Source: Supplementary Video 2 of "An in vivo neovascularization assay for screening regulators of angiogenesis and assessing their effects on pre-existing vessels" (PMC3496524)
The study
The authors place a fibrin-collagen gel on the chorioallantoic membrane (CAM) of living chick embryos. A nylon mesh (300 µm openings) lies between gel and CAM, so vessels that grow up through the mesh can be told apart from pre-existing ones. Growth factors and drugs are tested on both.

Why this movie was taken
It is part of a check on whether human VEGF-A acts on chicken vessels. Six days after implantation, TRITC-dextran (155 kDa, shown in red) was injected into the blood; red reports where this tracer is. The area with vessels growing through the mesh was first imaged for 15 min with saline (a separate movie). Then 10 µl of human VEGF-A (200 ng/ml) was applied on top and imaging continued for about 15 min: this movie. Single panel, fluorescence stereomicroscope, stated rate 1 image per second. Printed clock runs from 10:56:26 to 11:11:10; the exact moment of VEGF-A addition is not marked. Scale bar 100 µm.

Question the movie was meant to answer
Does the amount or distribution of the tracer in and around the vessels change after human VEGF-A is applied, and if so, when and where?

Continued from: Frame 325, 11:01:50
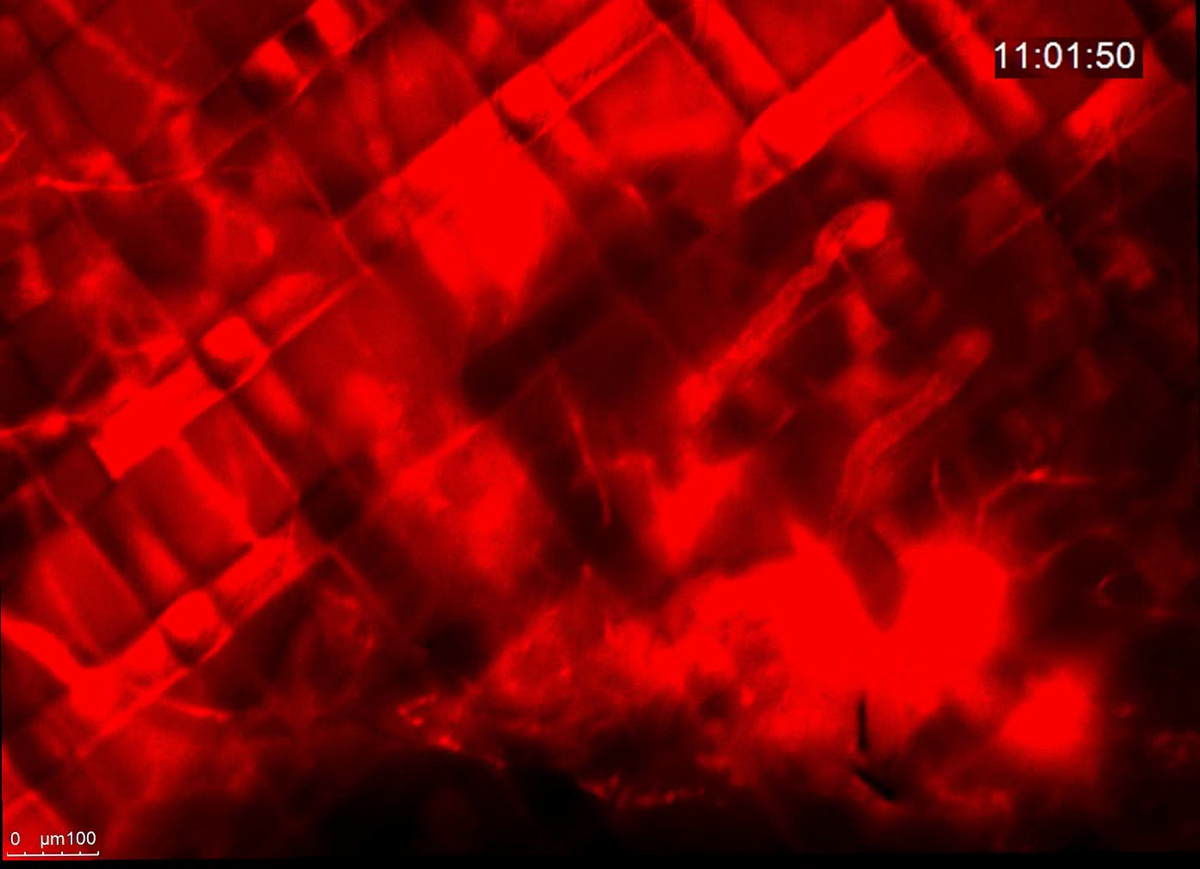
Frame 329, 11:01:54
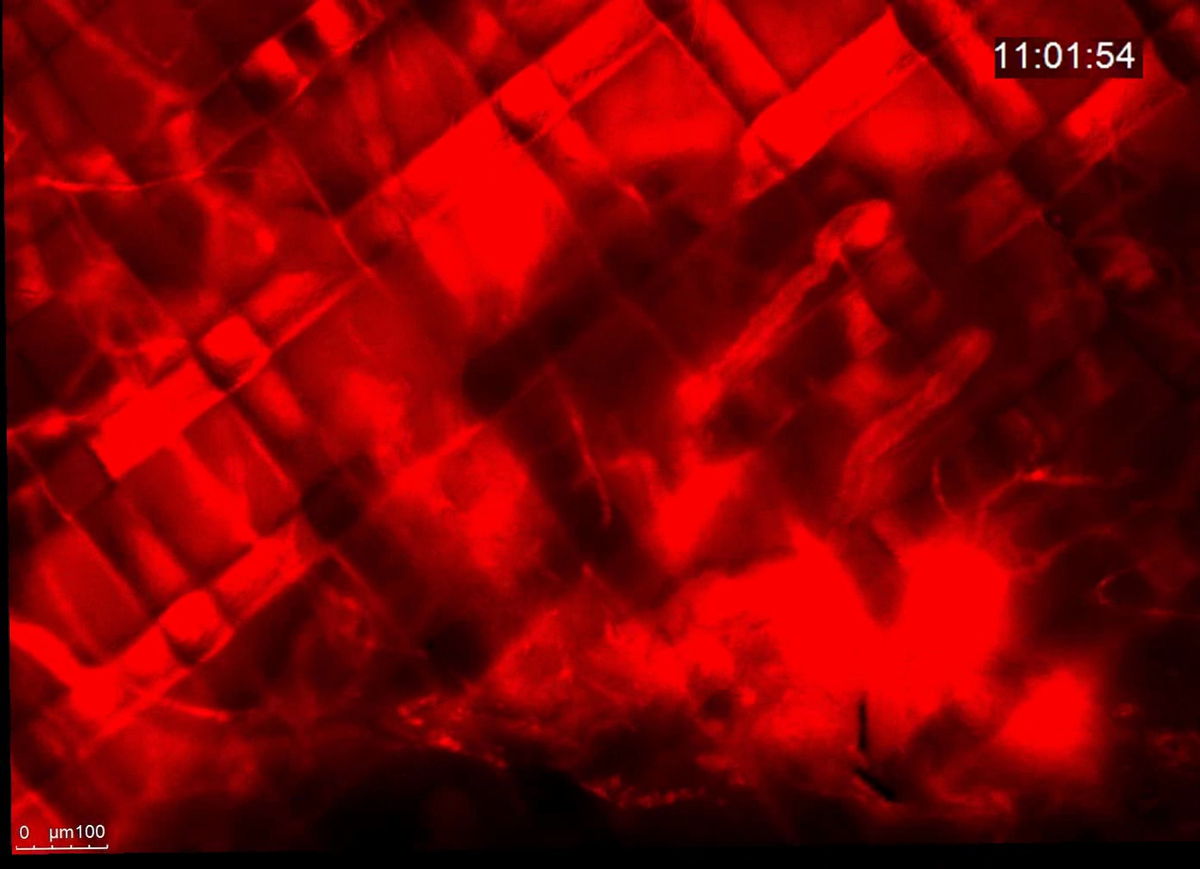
The new vessels and their leak come through a brief body-scale movement unchanged. At 11:01:52 the whole membrane, mesh included, shifts by roughly 80 µm, tilts slightly and blurs, and two seconds later it is almost back in place. The mesh has no motility of its own, so the embryo probably kicked or rocked beneath it, although a knock to the preparation would look similar.

During the movement the thicker vessel fades, the dark wedge narrows and fine branches vanish, then all return. Neither lumen filling nor leaked dextran would reverse so fast, so this is a change in depth. It blurs vessels, mesh and branches together, unlike the earlier loss of plasma that travelled along the thicker vessel while its surroundings stayed sharp.

The joined pool, the third patch and the cloud around the long tortuous vessel's lower loop regain nearly the same outlines, and no new leak opens. One such movement therefore did not visibly tear a vessel, but a delayed leak would not show within two seconds. The slow, focal losses of plasma still leave VEGF-A and an earlier injury possible.

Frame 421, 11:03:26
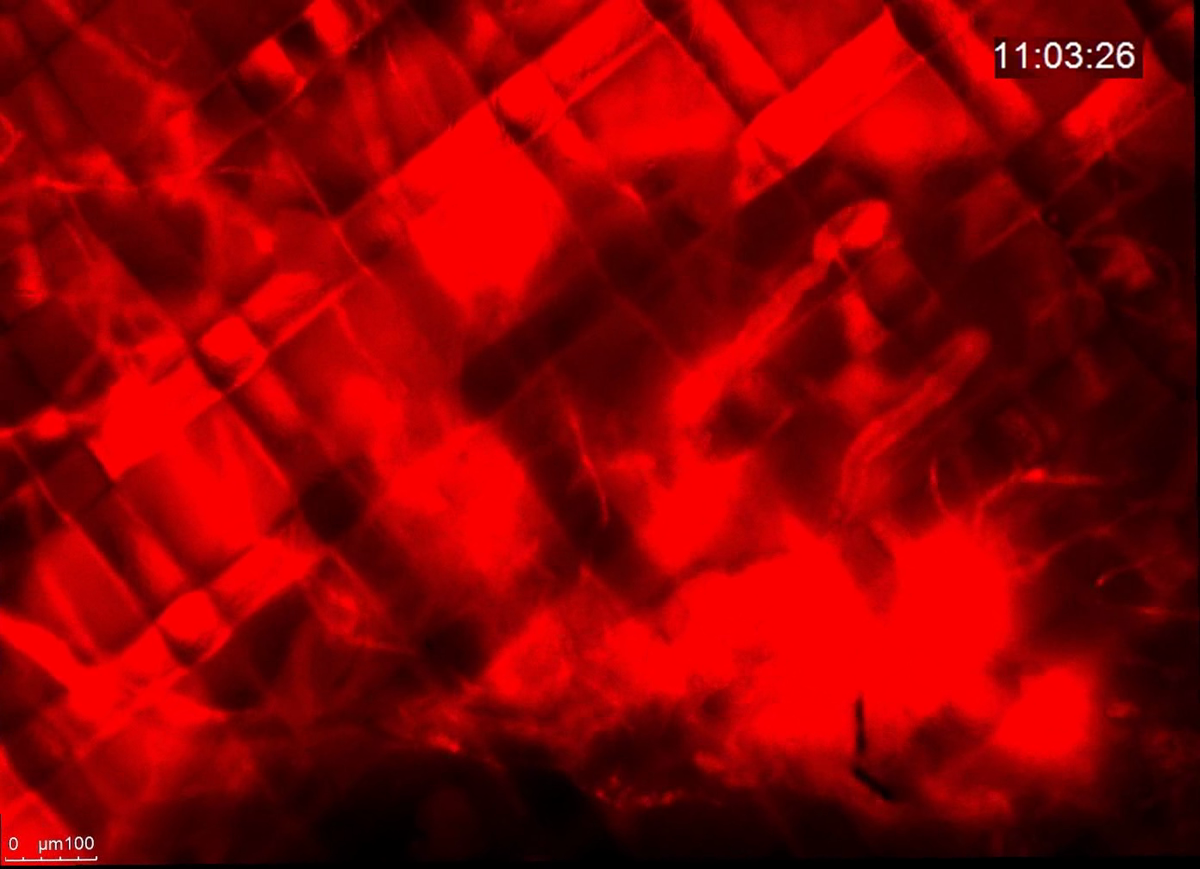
The new vessels keep losing plasma faster than the gel clears it, and the leaks outside the first pool now grow most. The cloud around the long tortuous vessel's lower loop and the patch between the tangle and the mesh both saturate, and dextran extends up the tortuous vessel until its lower half has a soft, haloed border. Several mesh openings also gain progressively, including the one crossed by the fine vessel network. Mesh edges are still crisp around 11:02:54, when the openings are already brighter, so defocus alone does not explain this. Deeper vessels probably leak there too, though light scattered from them by the mesh could contribute.

The joined pool becomes more continuous: dextran fills most of the textured tissue on its mesh-facing flank and below the dark wedge, whose tip shortens, while the far outer edge advances only about 10 µm. The third patch grows slightly.

Fine vessels and marginal granules blur by the end, which exaggerates the last gains, but the tortuous vessel's halo has built up over minutes. Leakage from several separate vessels favours a VEGF-A response over a single tear, but does not prove it.

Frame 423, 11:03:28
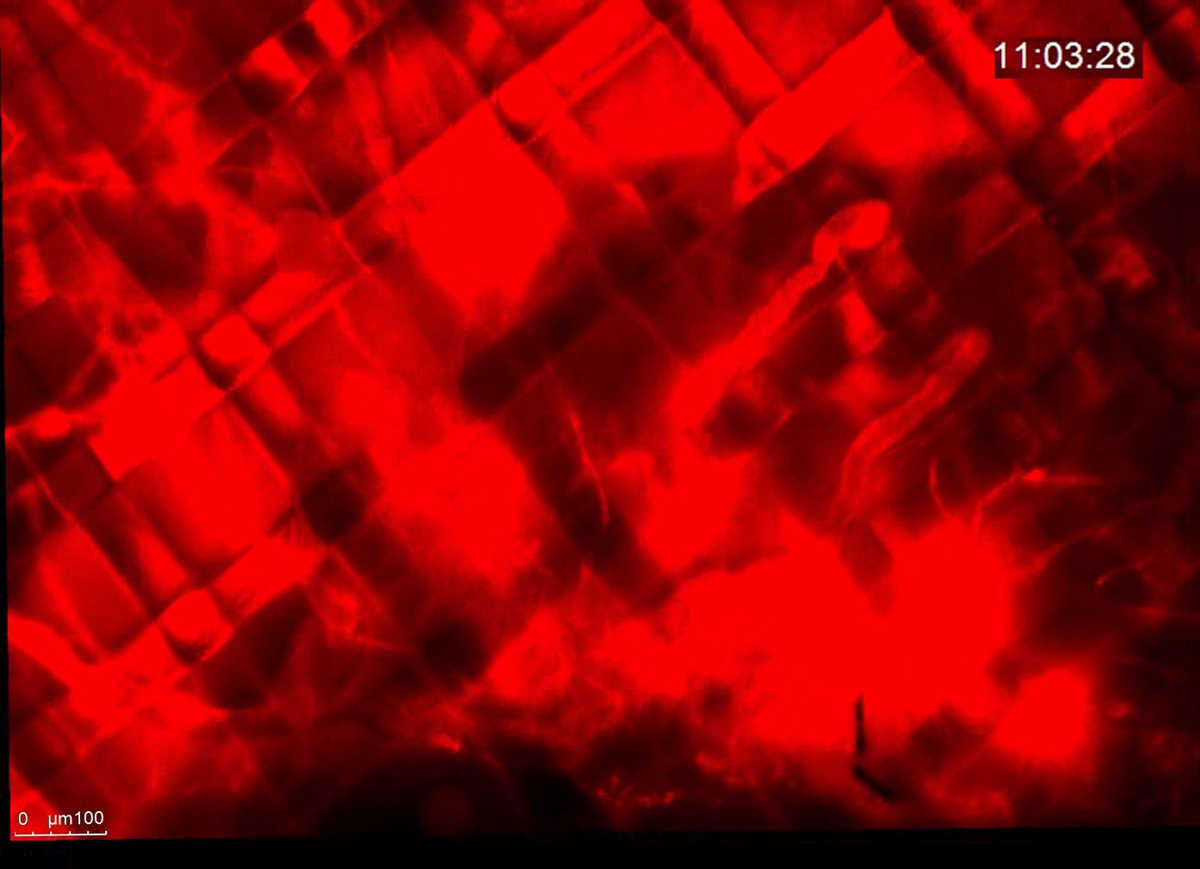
The main leak does not visibly advance over these two seconds. The joined pool and third dextran patch keep nearly the same soft outlines, and the dark wedge stays open, so plasma may still be escaping too slowly to show.

The mesh side brightens almost at once: gel openings, strands and the hazy patches between mesh and pool all gain signal, and the lower long tortuous vessel looks fuller. Dextran could not leak and spread across several hundred micrometres this fast, and mesh strands have no endothelium to open. The scale bar jumps about 30 µm while the vessels stay aligned, so the membrane probably moved again, changing depth or tilt and how much light reaches the camera from labelled tissue beneath the mesh.

This step is therefore positional. It does not undo the case for leakage at the tortuous vessel's lower loop and between pool and mesh, which rests on minutes of gradual gain, but it does warn against reading small gains in the mesh openings. The cause, VEGF-A or injury, is still unresolved.

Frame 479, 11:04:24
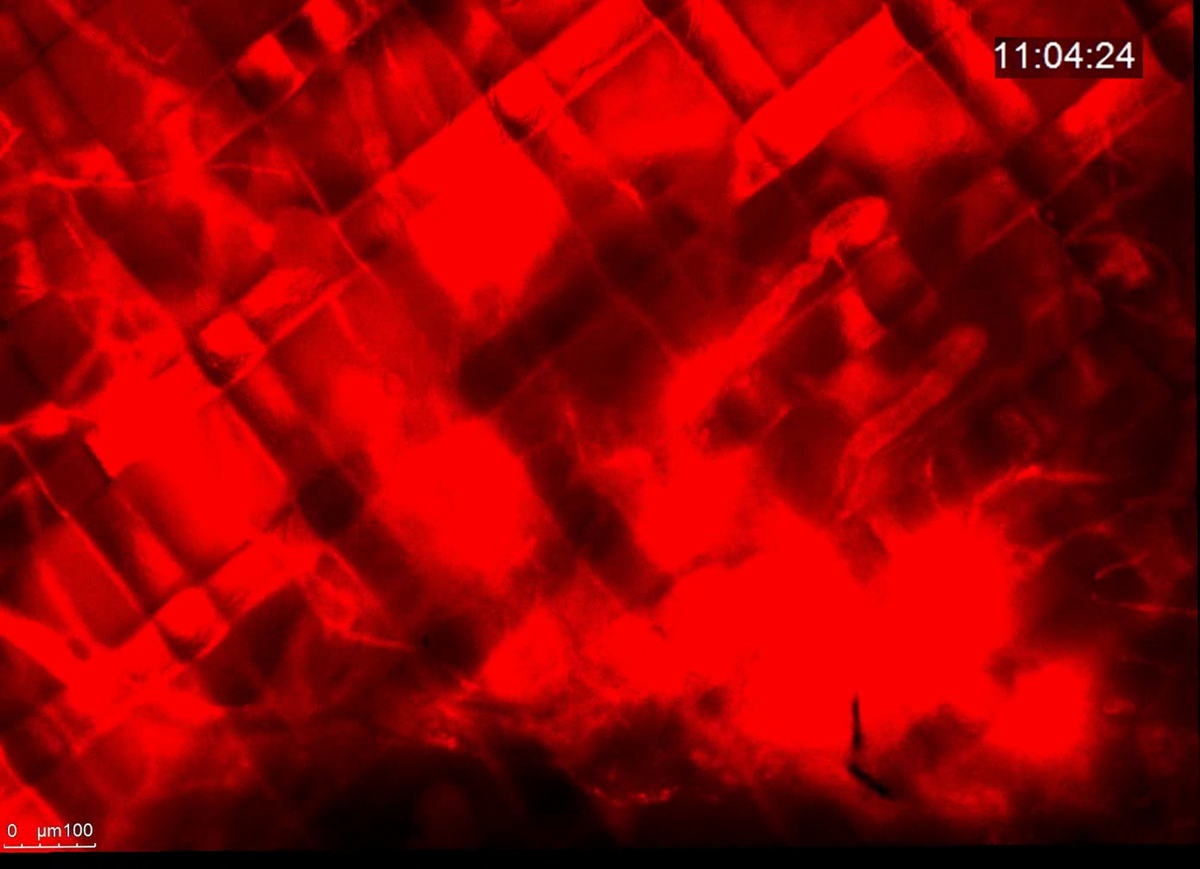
The first pool has entered a slow phase: over 56 seconds the joined pool and third dextran patch advance by only about 10 µm at most, mainly around the bases of the fine branches and in the narrowing gap between pool and patch. The dark wedge persists. Plasma escape may now nearly balance dispersal through the gel, though saturated centres could hide continued accumulation, so resealing of the junctions is not shown.

The leaks at the long tortuous vessel's lower loop and between pool and mesh still widen. The mesh openings gain little more, but they keep most of the tracer signal they had gathered after the tissue settles and the mesh edges sharpen at 11:03:38, so part of their earlier rise was real accumulation.

After 11:04:14, the fine vessel between the pool and the mesh fades and the thicker vessel's paired lines soften, perhaps from another change in depth or tilt. The long tortuous vessel's upper part keeps a defined border without a halo, so leakage remains selective; VEGF-A and local injury are still not separated.

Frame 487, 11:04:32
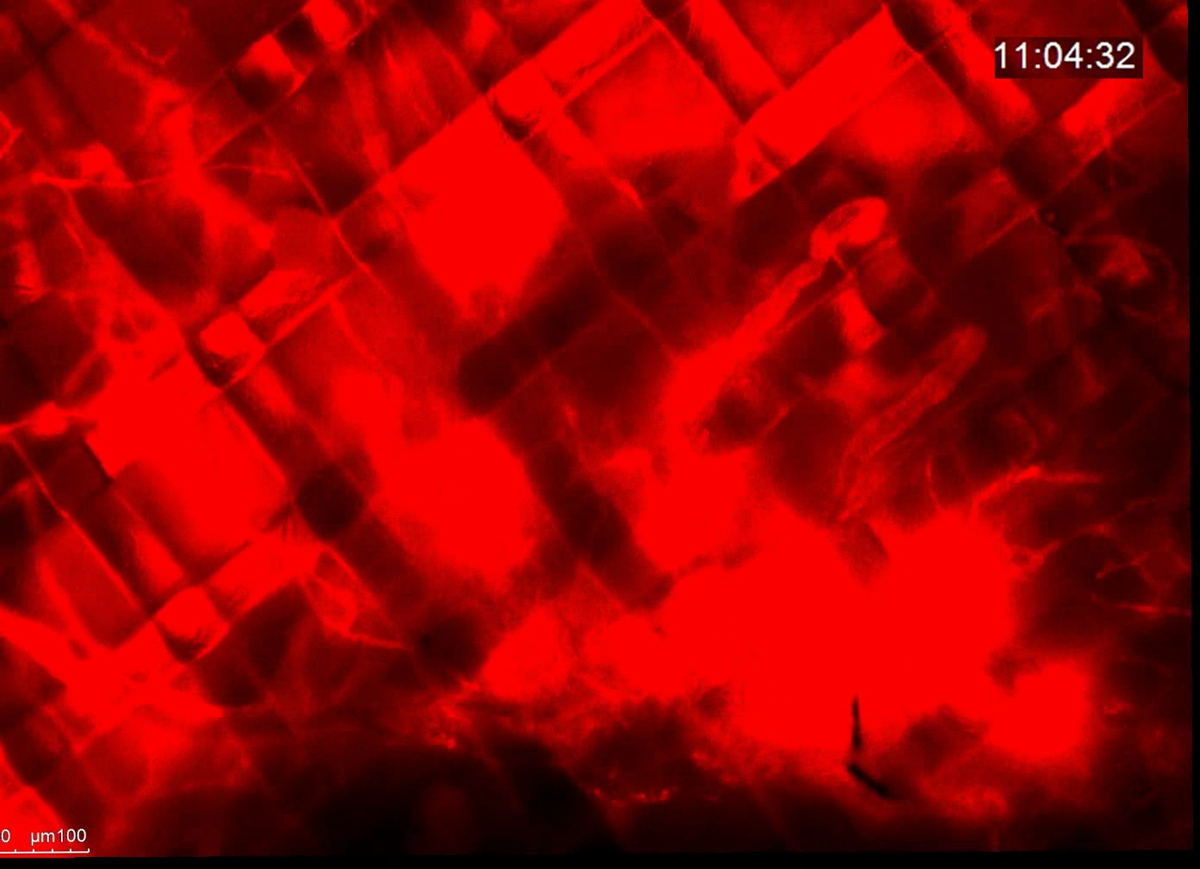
The new vessels ride out another brief tissue movement, and the leak does not clearly advance over these eight seconds. The joined pool and third dextran patch end with nearly the same outlines, the dark wedge stays open, and no new site appears, consistent with the slow phase already noted. The mesh side ends brighter than before, but a gain this sudden probably reflects a lasting change in tilt.

The membrane shifts by roughly 30 µm at 11:04:26, judging from the realigned scale bar. Vessels and mesh strands blur together, most at 11:04:28, then sharpen again by 11:04:30 to 11:04:32. The embryo probably moved, changing the tissue's depth. The thicker vessel's walls merge into a faint band and then return as paired lines around a mottled, tracer-filled lumen. Recovery this fast means depth change, not constriction or lost plasma.

While blurred, the long tortuous vessel's upper border and the fine branches look hazy without any lasting dextran outside them. The cloud around that vessel's lower loop stays put throughout, as leaked dextran should. VEGF-A and injury remain unseparated.

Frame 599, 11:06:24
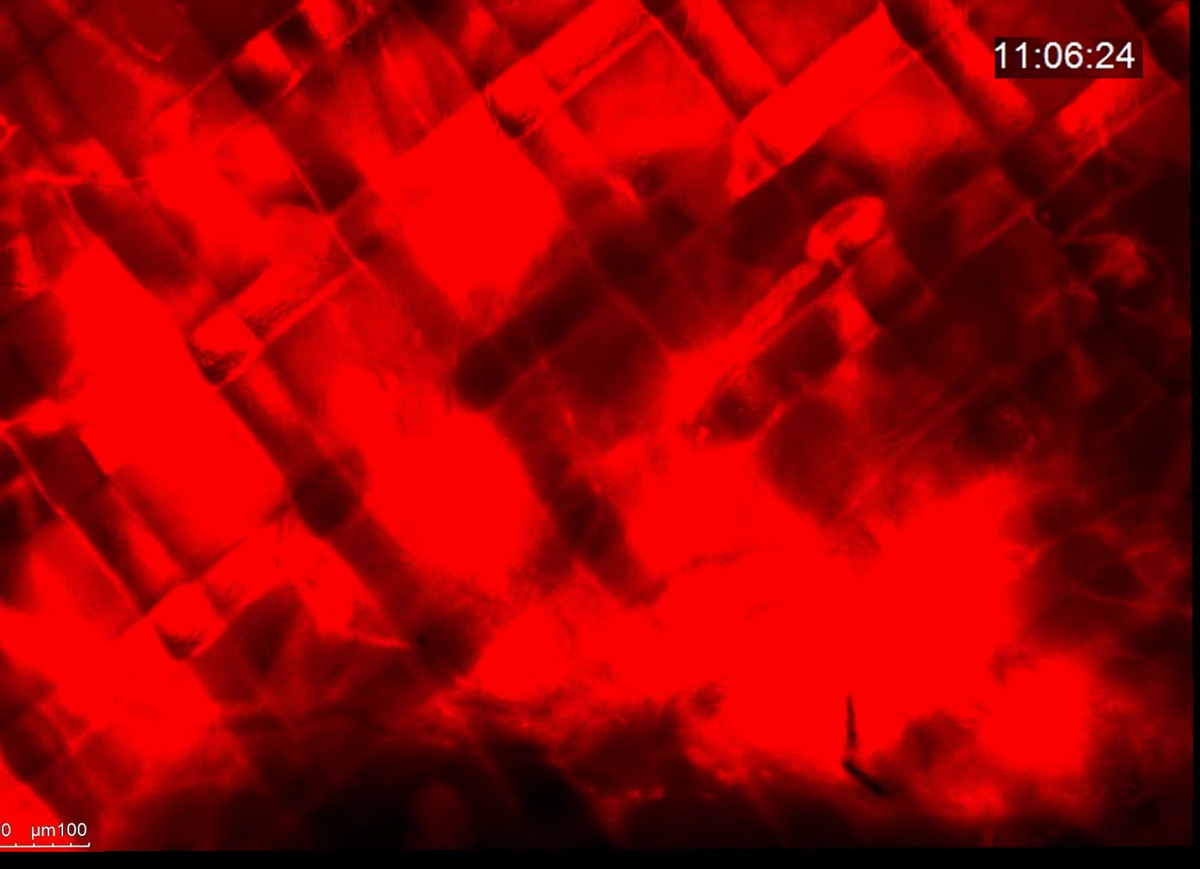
Two things happen together: a further region begins leaking strongly, and the thicker vessel loses its labelled plasma. In the mesh opening crossed by the fine vessel network, hundreds of micrometres from the main pool, dextran builds up from about 11:04:50 and faster after about 11:05:15. It has veiled most of the network by 11:05:28 and nearly fills the opening by the end. The adjoining mesh strand stays crisp and the rise takes tens of seconds, so movement or defocus explains it poorly. Dextran could not diffuse here from the main pool in minutes, so vessels in or beneath the opening are probably leaking.

From 11:04:32 the thicker vessel's lumen fades over about a minute, including the far end that dark gel still surrounds, and only faint lines remain. Mesh focus hardly changes, so its perfusion with labelled plasma has probably dropped a second time. In mouse skin, VEGF-A slows blood flow alongside leakage (PMC6048163); loss of pressure or plasma at the leaking vessels it joins could do the same here.

The main pool widens over the bases of the fine branches, which veils them. The upper long tortuous vessel keeps defined walls. Several leaking sites fit VEGF-A better than one tear, though several injuries remain possible.

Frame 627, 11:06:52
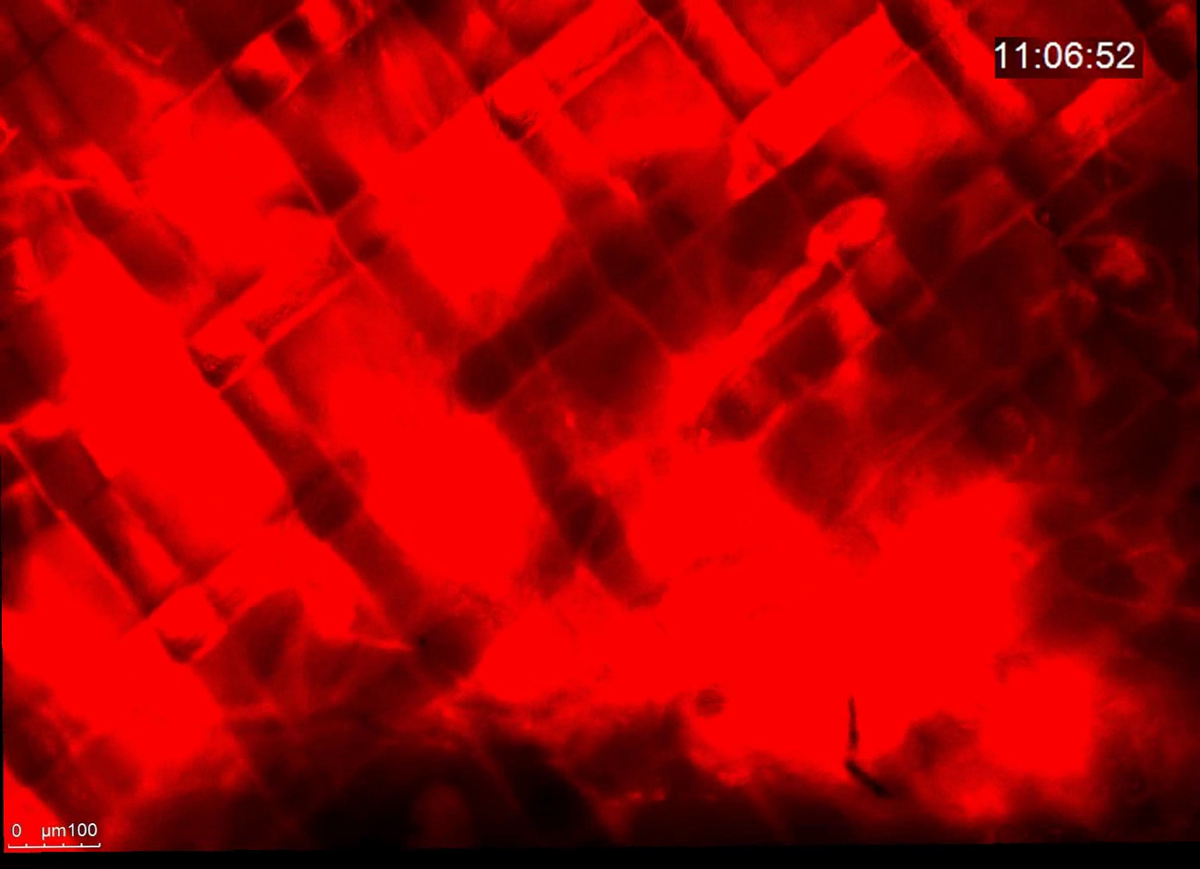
The mesh-side leak keeps growing and now outpaces the main pool. Over these 28 seconds, dextran fills more of the network-bearing opening and its neighbours, and the openings nearer the main pool lose their remaining texture as tracer gathers. Mesh strands stay dark and mostly crisp between them, so this is not a uniform brightening. The membrane shifts by roughly 40 µm from 11:06:32 and settles within about six seconds, yet the gain continues afterward, which favours plasma accumulation over position alone.

Probably several vessels in or beneath these openings are leaking together. In the saline movie the same openings brighten only slowly over 14 minutes and never fill like this. Together these fit a VEGF-A signal reaching many endothelial cells better than one tear, although the addition time is unknown. Saturation hides which vessels are the sources.

The main pool's edge creeps outward by roughly 5-10 µm, including around the third patch, whose faint outer fringe extends further. Tissue around one small dark spot also fills in. The upper long tortuous vessel remains distinct, while the thicker vessel stays nearly empty of tracer.

